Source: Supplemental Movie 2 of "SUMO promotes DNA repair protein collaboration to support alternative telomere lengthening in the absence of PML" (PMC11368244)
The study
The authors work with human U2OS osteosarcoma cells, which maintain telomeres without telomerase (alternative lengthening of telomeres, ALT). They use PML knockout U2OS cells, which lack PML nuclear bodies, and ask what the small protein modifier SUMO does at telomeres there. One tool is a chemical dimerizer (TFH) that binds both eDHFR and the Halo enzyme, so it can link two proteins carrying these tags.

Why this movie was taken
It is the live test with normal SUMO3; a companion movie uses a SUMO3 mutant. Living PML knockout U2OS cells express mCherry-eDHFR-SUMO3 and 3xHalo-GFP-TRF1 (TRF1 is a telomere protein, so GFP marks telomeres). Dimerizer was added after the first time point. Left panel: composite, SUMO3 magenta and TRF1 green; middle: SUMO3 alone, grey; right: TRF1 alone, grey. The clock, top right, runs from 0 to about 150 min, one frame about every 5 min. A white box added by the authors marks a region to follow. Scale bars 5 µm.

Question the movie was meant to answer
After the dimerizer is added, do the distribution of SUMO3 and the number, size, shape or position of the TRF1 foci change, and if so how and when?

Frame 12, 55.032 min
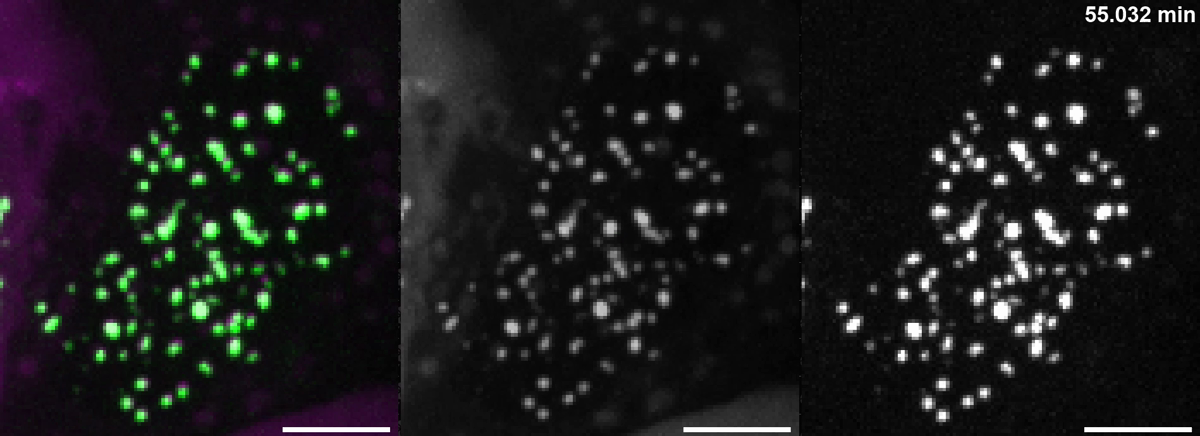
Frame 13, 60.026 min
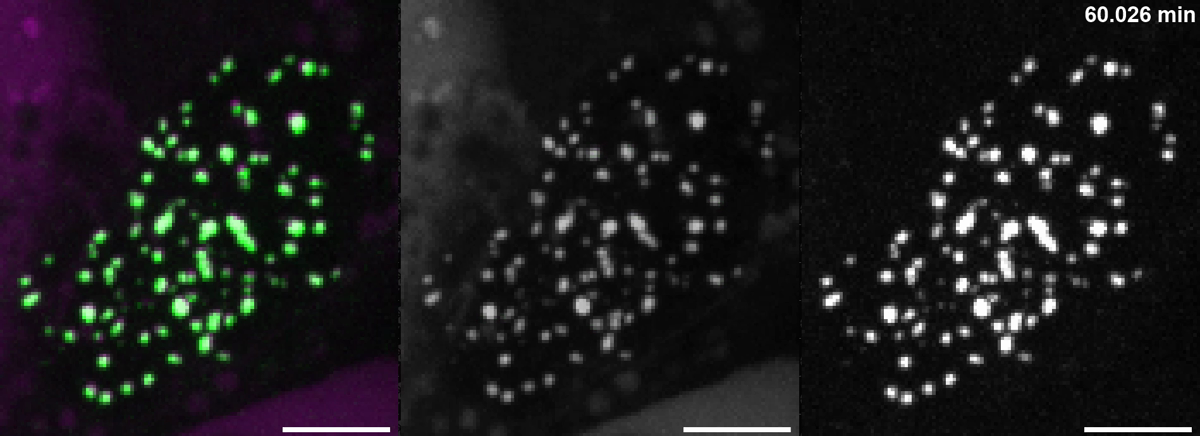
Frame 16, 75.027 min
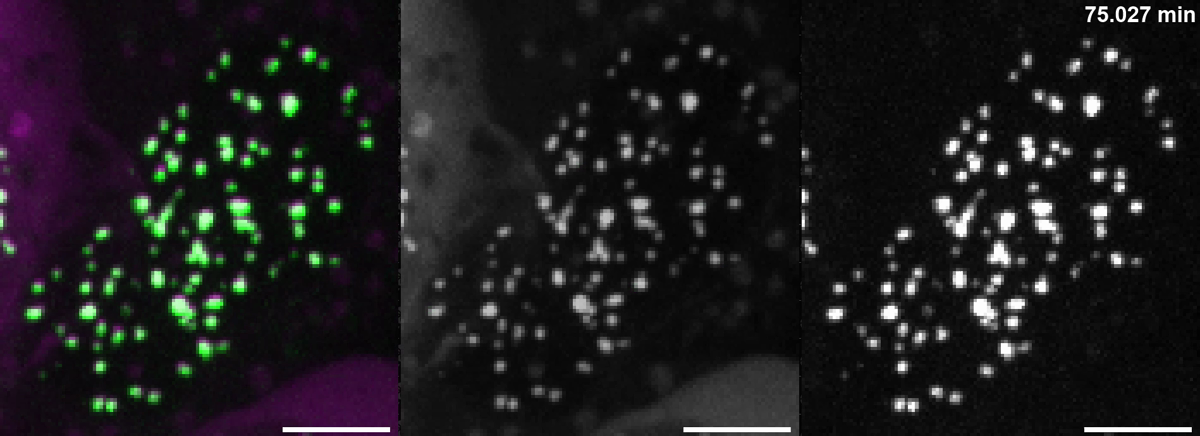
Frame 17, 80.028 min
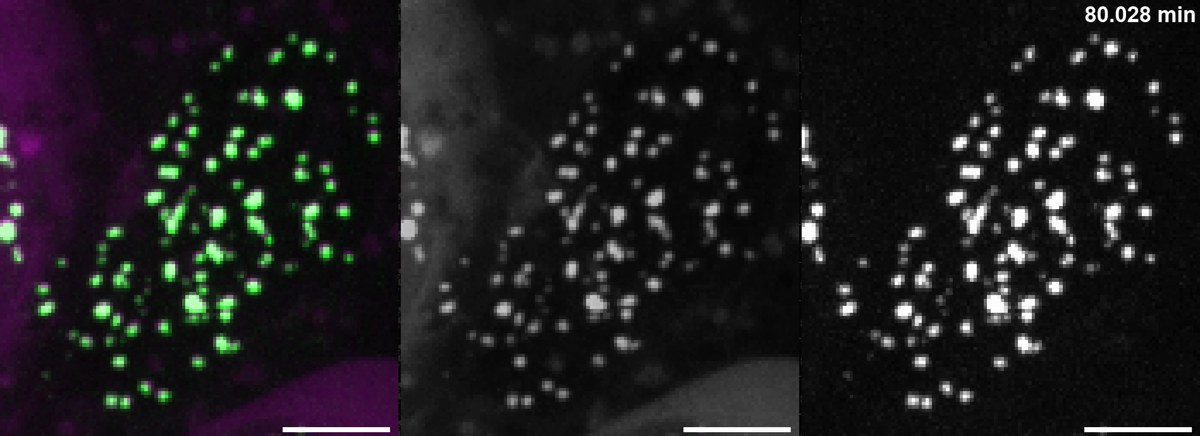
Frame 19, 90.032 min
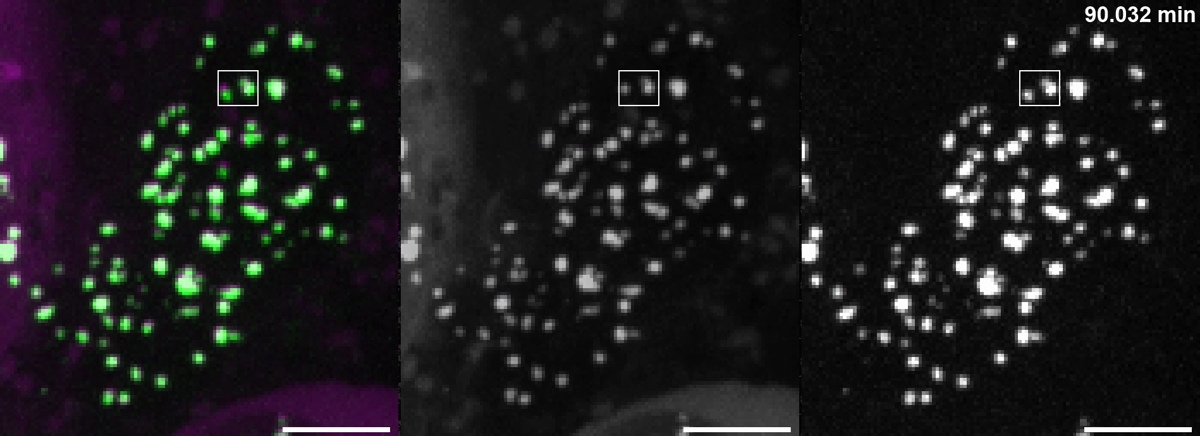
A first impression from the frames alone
The boxed fusion may be the re-closing of a pair that had already touched and split. Seen: the bright boxed partner sits beside the large round focus well before the box appears. It looks elongated or two-lobed from about 60-65 to 80 min, has a small partner nearly touching at 85, stands about 1 µm from that partner at 90, forms a bar at 95 and a single focus at 100. Inference: the event may not be a first encounter of two independent telomeres. It may be one cycle of a repeatedly contacting pair that finally compacted, perhaps held by a short tether or a chromatin link. A ratchet of repeated contact followed by one lasting capture would differ from simple droplet collision and would explain why the other near neighbour never joins. Identity across 5 min gaps is not certain.

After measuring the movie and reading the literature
The boxed telomere pair were long-standing near neighbours
In one telomere pair shown as a fusion event, the two spots had already lain side by side for about half an hour, moved apart to 1.1-1.4 µm once, and then merged; whether earlier contact helps a merger could not be tested.

What could not be tested comes first. Whether earlier contact makes a telomere merger more likely needs distance-matched pairs, depth and faster imaging. My attempt at merger rates missed the authors' own boxed merger, so it is set aside, although its lean was towards the first reader's idea. What follows rests on one pair in one cell.

In this cell SUMO3 is recruited to telomeres and the authors box two foci that merge at 90-100 min. These were not strangers. The smaller and brighter partners can be followed as separate spots from about 30 min, 1.1-1.5 µm apart until 55 min. From 60 to 85 min they lie 0.6-0.9 µm apart in TRF1, nearest at 65 and 85 min but always resolved. At 90 min they stand 1.1-1.4 µm apart, at 95 min they form a bar and at 100 min one focus. SUMO3 gives the same course, and the partners keep distinct brightness. The product rounds by about 115 min and stays single to the end.

The observation therefore holds, with two corrections: the 'touch' was adjacency in a maximum projection, and the bright partner is itself often double. The proposed refutation, a small focus arriving after 80 min, is not favoured, because no neighbour goes missing and local SUMO3 signal does not rise; but identity across 85-90 min is not certain.

The interpretation is partly supported. Not a first encounter: supported here, and earlier adjacency was seen by eye in 2 of 3 other boxed pairs (SUMO1 and SUMO2, not Rad52). A repeating ratchet: not shown. Close-open-close histories were counted in all 6 cells analysed, 39 of 349 pairs with contact, including 4 of 44 in the SIM-binding mutant, so cycling alone need not mean capture. These counts are approximate, since the tracker swapped identities on the boxed pair. Against ordinary wandering, this pair made 3 large steps in 14 where about 8% is typical, and contacts opened more often per frame in the SUMO3 cell than in the mutant (0.115 against 0.031), which also moved less. I put ordinary constrained wandering at about 60%.

The paper reports the fusion; the text, legends, Fig. 3 and Fig. S4 as read do not describe its history. PMC8988007 already shows that telomeres rarely meet, coalesce when forced together, and sometimes relax back before contact. What is left is one detailed history, and a caution: the boxed clip begins at the last separation and omits about half an hour of adjacency.

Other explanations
1. A tether or repeated contact promotes capture: about 15%. For: long proximity, reclosure within 5 min, large steps of this pair, merger-rate lean in two movies (unreliable). Against: no visible bridge at 90 min (saddle 0.07 TRF1, 0.01 SUMO3); the Rad52 boxed pair merged without earlier contact seen. Unlabelled DNA cannot be excluded.
2. The early partner joined the bright focus at 90 min (its side lobe) and another focus merged later: about 15%. For: an apparent move of about 0.8 µm and the side lobe at 90 min; tracker started a new track for the small focus at frame 19. Against: no neighbouring focus goes missing; SUMO3 sum unchanged, 30976 to 31151; TRF1 59567 to 62724, with box lines contaminating the sum; the bright focus already looked double earlier.
3. The contacts at 60-85 min were projection overlap at different depths: about 10%. A depth difference is possible at any frame; six frames in a row make it less likely as the whole explanation.
4. Noise or drift: rejected; both channels agree and pair distance is unaffected by whole-nucleus drift.

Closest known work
Nearest opened: PMC8988007 (passages). In living mammalian cells telomeres move subdiffusively, are thought to be tethered, and rarely meet; one potential coalescence in 60 cells imaged for 1 h; brought together by light-made droplets, 11 of 24 attempts coalesced, and in several instances telomeres detached before contact and relaxed back. Same: telomere coalescence, limited motion, approach without merger. Differs: no SUMO3 recruitment and, in the passages read, no pair followed through contact, separation and merger. What is left as new: one such history for one SUMO3 pair.
PMC8613291 (opened, passages): simulated nucleoli; chromatin network gives a barrier to merging with a dumbbell transition state. Differs: nucleoli, simulation.
PMC11368244 (source, opened): the fusion without its history.
PMC2585561 (abstract opening only): heterogeneous telomere motion in live cancer cells.

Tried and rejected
Merger rate with against without earlier contact, pair-frames at 0.75-1.3 µm: main 6 of 401 against 11 of 1375; Rad52 4 of 267 against 0 of 958; mutant 1 of 262 against 2 of 1104; FokI 2 of 272 against 2 of 678; SUMO1 0 of 375 against 0 of 1137; SUMO2 0 of 275 against 0 of 853. The lean, where any, is towards the first reader's ratchet and against my reading. It is not used either way: the detector missed the authors' boxed merger, one main-movie merger was listed twice, distances were not finely matched, and pair-frames are not independent. Automatic cycle counts likewise did not recover the boxed pair and were not checked by eye. Reading the 90 min side lobe as the old partner: less likely, not excluded. Matching Fig. 3B zooms to frames: first zoom uncertain. The back-tracked sheets follow whole-nucleus registration, so the pairs drift within the crops.

